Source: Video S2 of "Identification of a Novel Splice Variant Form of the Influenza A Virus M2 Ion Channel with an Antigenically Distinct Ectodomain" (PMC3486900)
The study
The authors investigate how influenza A virus might replicate without its usual M2 protein, an ion channel that spans membranes. They use mutant viruses, RNA and protein analysis, infected mice and microscopy of infected or transfected cells.

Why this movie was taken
It is part of a comparison of where M2 and an M2-related protein with a different N-terminal ectodomain (M42) are found in living cells. A549 human lung adenocarcinoma cells were transfected at the same time with plasmids for M2-GFP and M42-mCherry; no virus was added according to the methods described. They were imaged unfixed at 37°C, 16 h later, on a Leica SPE confocal microscope, as single optical slices. This file shows only the green channel, M2 fused to GFP; the red M42-mCherry channel is not shown. Single panel, 45 frames; the frame interval is not stated and no clock is printed. Scale bar 25 µm.

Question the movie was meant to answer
Where in a living cell is M2-GFP found, and how, if at all, does its distribution change over time?

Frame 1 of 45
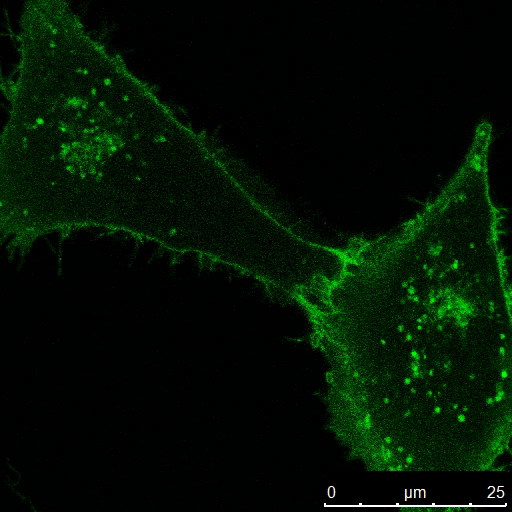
These A549 lung cells are making M2-GFP from a plasmid, so the tagged channel's traffic can be followed without other viral proteins. In infected cells M2 is known to form a tetrameric proton channel: it is inserted into the membrane at the ER, passes through the Golgi, where it can buffer acidity, and reaches the plasma membrane, where it helps virions bud. In incoming virions it lets protons in during uncoating. The movie asks where M2-GFP resides and whether those pools move or exchange; M42-mCherry is also expressed but not shown.

At 16 h after transfection, M2-GFP has already reached the cell surface, since it outlines both cells and their fine protrusions, which probably include filopodia and retraction fibres. It is strongest where the two cells meet, plausibly because folded or apposed membranes add up in one optical slice. A second pool sits inside: each cell has a clustered, probably juxtanuclear compartment, surrounded by scattered puncta up to about 1 µm across. The cluster could be Golgi/trans-Golgi or recycling endosomes, and the puncta could be secretory carriers, endosomes or lysosomes; without organelle markers, and with overexpression, location alone cannot decide. Direction of traffic cannot be read from one frame either.

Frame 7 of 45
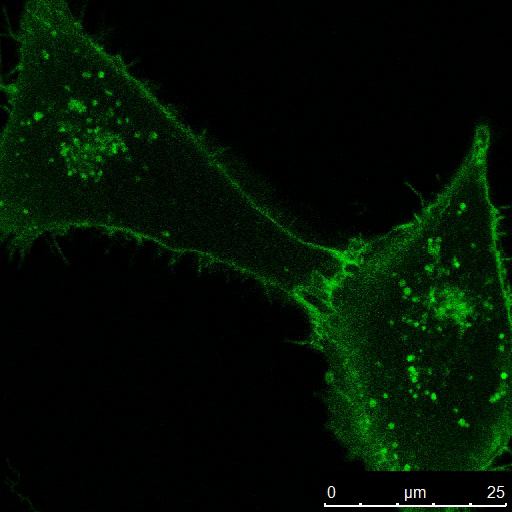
M2-GFP stays divided between the same two pools, but the small carriers in the inner pool are being moved about. In both cells the puncta around the juxtanuclear cluster change their arrangement from frame to frame, and many that can be followed shift only about a micrometre. The clusters and the row of puncta along the far edge of the right cell largely hold their places. This fits vesicles making short, motor-driven or confined movements around an anchored Golgi or recycling compartment, though no microtubules are labelled. Puncta that appear or vanish may simply cross the optical slice, and no budding from the cluster or fusion with the surface can be made out.

The surface is active too: M2-GFP-lined protrusions swing and reach out, including a thin one on the right cell's upper margin, probably actin-driven filopodia, while the cell outlines and their contact barely change. The protein thus remains in the membrane as it is reshaped, with no visible net transfer between pools.

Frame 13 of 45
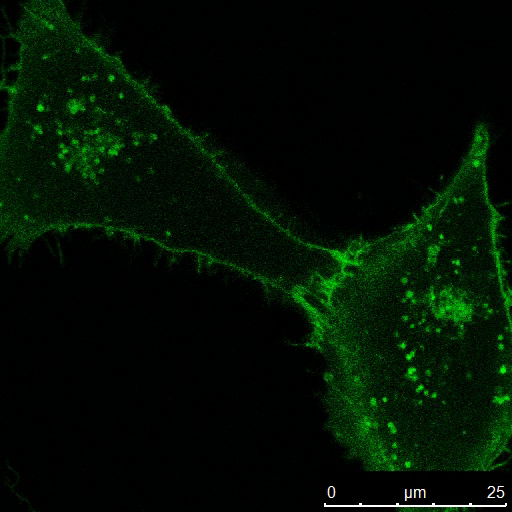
The two cells keep M2-GFP in the same surface and internal pools while carriers in the right cell line up briefly. Puncta in the string below its juxtanuclear cluster draw together into a beaded chain about 4 µm long by frame 12, then spread along a slant in frame 13, each moving about 1–2 µm. The cluster and the upper puncta along the far edge stay nearly in place, whereas the slanting lower group of that row bunches into a compact knot from frame 8 on. Some carriers therefore seem to engage motors, probably on microtubules, while others are tethered or confined, though neither is labelled.

Some carriers may be tubular: a thin streak leads to a punctum near the left cell's upper end, and another lies along the right cell's upper margin. Tubules are common in sorting and recycling traffic, but membrane folds or fast motion during the scan could also look like this.

The thin protrusion on the right cell's upper margin swings upright over frames 8 and 9, then fades over the next few frames. Its base dims while its outer part is still visible, so it more likely lifted out of the slice than shortened. The contact retains its M2-GFP, consistent with a pool that is stable overall, although balanced delivery and uptake would look the same.

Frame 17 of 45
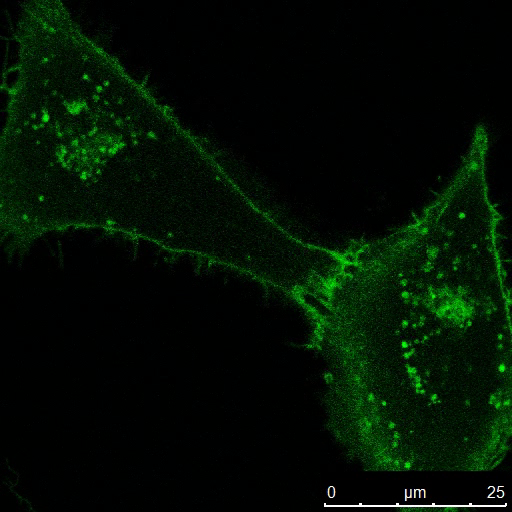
M2-GFP carriers in the right cell line up again along the path of the earlier chain. Below the juxtanuclear cluster, puncta that had spread out draw together over four frames into a nearly continuous chain about 4 µm long, each shifting about a micrometre or less. A looser row now links the upper part of this string with the area beneath the cluster. Such repeated alignment suggests that the carriers share a track, probably microtubules, or a boundary such as the nuclear edge. They remain distinguishable, so this is better read as clustering than fusion.

Above the cluster, an elongated M2-GFP body becomes a rounder, faintly hollow structure of about 1.5 µm with smaller puncta beside it. M2-GFP may therefore lie in the limiting membrane of an enlarged endosome or vacuole; fission is possible, but tilting through the slice would look similar.

The left cell extends a short protrusion from its upper margin, which persists for several frames and carries M2-GFP. The main clusters and the cell contact hold steady, so the changes are again local, with no visible exchange between pools.

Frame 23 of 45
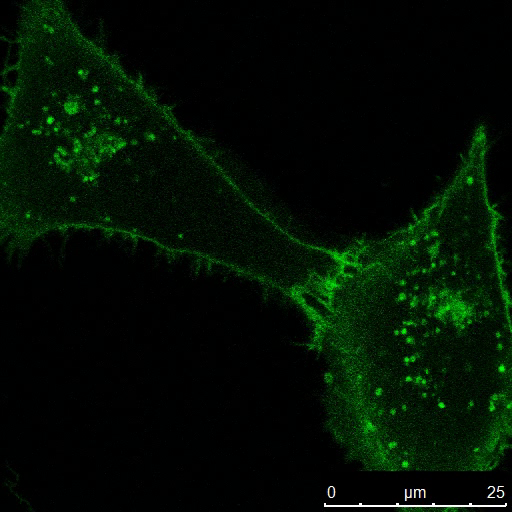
The M2-GFP carriers that had lined up in the right cell disperse again, so the alignment was transient and did not end in visible fusion. The chain below the juxtanuclear cluster bunches at its far end, strings out once more around frame 20, swings into a short crosswise row at frame 22, then separates into pairs and small groups. Such regrouping fits carriers repeatedly engaging and leaving microtubule motors, or touching and releasing one another, though neither is labelled.

Above the cluster, the larger M2-GFP body may be shedding carriers. It stretches at frame 18, its lower end tapers to a tail at frame 19, and a punctum lies at the end of that tail from frame 20. By frames 22–23 this punctum belongs to a row of small carriers about 4 µm long, strung between the body and the cluster. Tubulation and fission of an endosome would look like this, but other carriers could have moved in to meet the body, and no break is caught between frames.

In the left cell, bead-like elements of the cluster join into curved rods and a straight band about 3 µm long, as if vesicles aligned or fused into tubules. The irregular M2-GFP-rich body beside that cluster becomes rounded, about 2 µm across, perhaps an endosome or vacuole relaxing or vesicles compacting.

The surface pool and cell contact persist, with no visible net shift of M2-GFP between surface and interior.

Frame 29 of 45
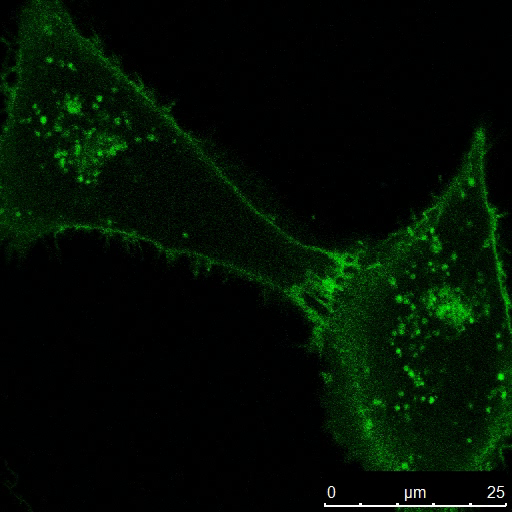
The M2-GFP carriers in the right cell line up once more below the juxtanuclear cluster, which supports a shared track or boundary over chance encounters. Small groups draw together over the first three frames, then form a short slanting chain that persists to the current frame. The individual puncta stay distinguishable, and those nearer the cluster spread into a looser group, so reversible association again explains this better than fusion. Microtubules probably supply the track, though they are unlabelled. Along this cell's far edge, the upper puncta largely hold their places while the lower group keeps rearranging, by movement or by crossing the slice.

In the left cell, the rounded body turns lumpy again, and the curved rods in the cluster give way to more separate puncta. This suggests that these compartments deform or regroup reversibly, although tilting could contribute.

At the contact, the M2-GFP-lined strands have drawn slightly apart: the slit between them is now about 1.2 µm wide, against 0.9 µm at the start, and darker. The cells are probably remodelling or loosening their junction here while the strands still bridge it. The surface and contact pools persist, with no visible net transfer.

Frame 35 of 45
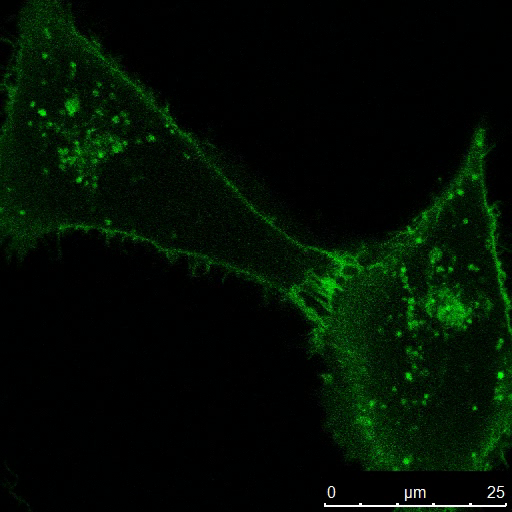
The right cell's M2-GFP carriers form their longest alignment so far, now beside the juxtanuclear cluster instead of only below it. Scattered puncta on the side facing the neighbour draw into a loose column by frame 33, then into a nearly continuous file about 8 µm long. The earlier slanting chain compacts and thins out, leaving one prominent punctum and a few looser ones roughly in line with this file. The length and straightness strengthen the case for a shared track, probably a microtubule bundle, although the unlabelled nuclear edge could also confine them. Individual carriers still show as beads, and no net direction of travel is evident.

Above the cluster, the M2-GFP body again looks rounded and hollow, consistent with the protein lining a deformable endosome or vacuole. The left cell's lumpy body becomes compact again, supporting reversible reshaping, though tilting remains possible. The clusters, surface and contact pools persist, so this is local reorganization without visible net transfer.

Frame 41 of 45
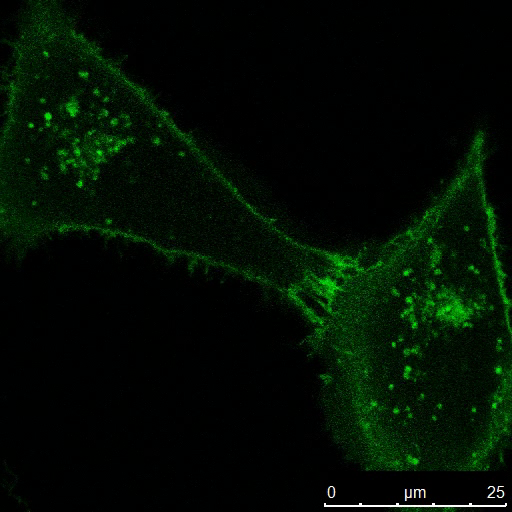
The M2-GFP file beside the right cell's cluster breaks up within a frame or two, so even the longest alignment was transient. Its upper carriers separate, while those level with the cluster gather by frame 38 into a compact, bent group that persists to the current frame. Farther down, a prominent pair of puncta stays nearly in place as carriers below it spread out singly. One stretch therefore keeps its carriers while its neighbours let go, as expected if vesicles engage and leave a shared track, probably microtubules, with some tethered. A rigid nuclear boundary alone explains this less well.

Several puncta along this cell's upper margin are lost while the surface outline remains. Some broaden and dim over frames 38–40 before they go, so leaving the slice is likelier than fusing with the membrane, though fusion cannot be excluded.

The hollow-looking body above the cluster lengthens again, and by frame 40 a thin column of M2-GFP and small puncta runs from it toward the cluster. Carriers may be passing along a second track there, or the body may be drawing out a tubule.

Both clusters keep their M2-GFP. At the contact, the bridging strands persist, but the membrane beyond the slit, at the outer edge of the junction, dims more than the rest of the surface, so it is retracting or leaving the slice. No net transfer between pools is visible.

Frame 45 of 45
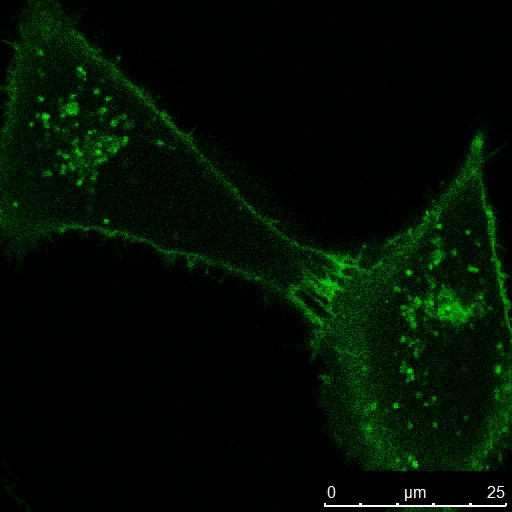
The M2-GFP carriers in the right cell form small knots while staying in much the same places, which supports local tethering alongside movement on a track. The prominent pair below the juxtanuclear cluster becomes a lumpy group by frame 42 and stays put. Carriers just above it compact in frame 43, then loosen, and the bent group beside the cluster persists. Individual puncta remain visible in these groups, so docking or crowding is likelier than completed fusion.

In the left cell, a lone punctum seen in every frame moves about 2.5 µm toward the outer margin, with one sideways step, so it is probably motor-driven with changes of course. No fusion with the surface is seen. Near the right cell's tip, a thin M2-GFP-lined protrusion that was faint at frame 41 becomes sharp and about 4 µm long in the last frame. A shorter one stood there earlier, so this is probably a filopodium regrowing or swinging back into the slice.

Across the movie, M2-GFP stays at the surface and contact, in a juxtanuclear compartment and in mobile puncta. Surface and clusters dim together by about 10–20%, as bleaching would cause, with no gain of one pool over another. Carriers regroup continually, yet the overall distribution barely shifts; balanced exchange remains possible, and identifying the compartments would need organelle markers.

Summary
M2-GFP, made without other viral proteins, occupies the surface and internal membranes of both A549 cells throughout the movie. Because the frame interval is unknown, times are frame numbers. At frame 1, M2-GFP already lines the plasma membrane, its protrusions and the cell contact. It also fills a probably juxtanuclear cluster surrounded by puncta. M2 is known to reach the surface through the ER, Golgi and trans-Golgi network (PMC5165196), so the cluster could be Golgi, trans-Golgi or recycling endosomes, and the puncta secretory or endocytic carriers.

The carriers keep regrouping, mostly over 1–2 µm. In the right cell they form chains near frames 12, 17 and 28, with dispersal between, then an approximately 8 µm file at 35 that breaks up by 41. Probably they engage and leave microtubules. Larger bodies reversibly round up and deform, and one may shed carriers around frames 18–23. Protrusions come and go, and a slit within the contact widens slightly. Surface and clusters dim together by 10–20%, as in bleaching, with no visible fusion or net transfer.

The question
M2-GFP is found at the plasma membrane, including protrusions and the cell contact, in a juxtanuclear compartment, and in scattered mobile puncta. Frame 1 shows all of these, and frames 13, 23, 35 and 45 show that they persist. The distribution changes locally, as carriers move and regroup (frames 12, 17, 28, 35 and 41), but not overall.

The movie answers the question partly: clearly for this general pattern in two cells, but not for organelle identity, direction of traffic or exchange rates. A steady pattern could hide balanced delivery and uptake. Punctum signal falls below the right cluster but rises in the left cell, so tilting of the slice probably contributes. Overexpression and co-expressed M42-mCherry may affect location. This file alone cannot compare the two proteins, but the study's companion movies of the same cells show M42-mCherry in most of the same puncta and only weakly in the right cell's cluster. The cluster and the puncta are therefore probably different compartments.

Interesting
1. M2-GFP carriers repeatedly line up below or beside the right cell's cluster (frames 12, 17, 28 and 35). They may share a microtubule bundle, with the nuclear edge also confining them. I am confident of the alignment, only moderately of the cause. Labelling microtubules and nuclei, tracking carriers at a known interval and adding nocodazole would test it.

2. The body above that cluster looks rounded and hollow most clearly at frame 35, faintly at 17, but elongated or irregular at 23 and 45. Around frames 18–23 its lower end tapers and a row of puncta lies beneath it. It may be a deformable endosome or vacuole that sheds carriers, possibly swollen by M2 channel activity. Confidence is low, since tilting or arriving carriers could explain it. Fast z-stacks, Rab5/Rab7/LAMP1 markers, a pH sensor and a channel-dead M2 would help.

3. At the contact, the slit between M2-GFP-lined strands widens from about 0.9 µm at frame 1 to 1.2 µm by frame 28 and then holds, while the membrane at the junction's outer edge fades to little more than half its starting signal. The cells may be partly separating while adhesive strands or retraction fibres hold. Confidence is moderate for remodelling, low for separation. E-cadherin and actin labels, z-stacks and a membrane-dye control would test this.

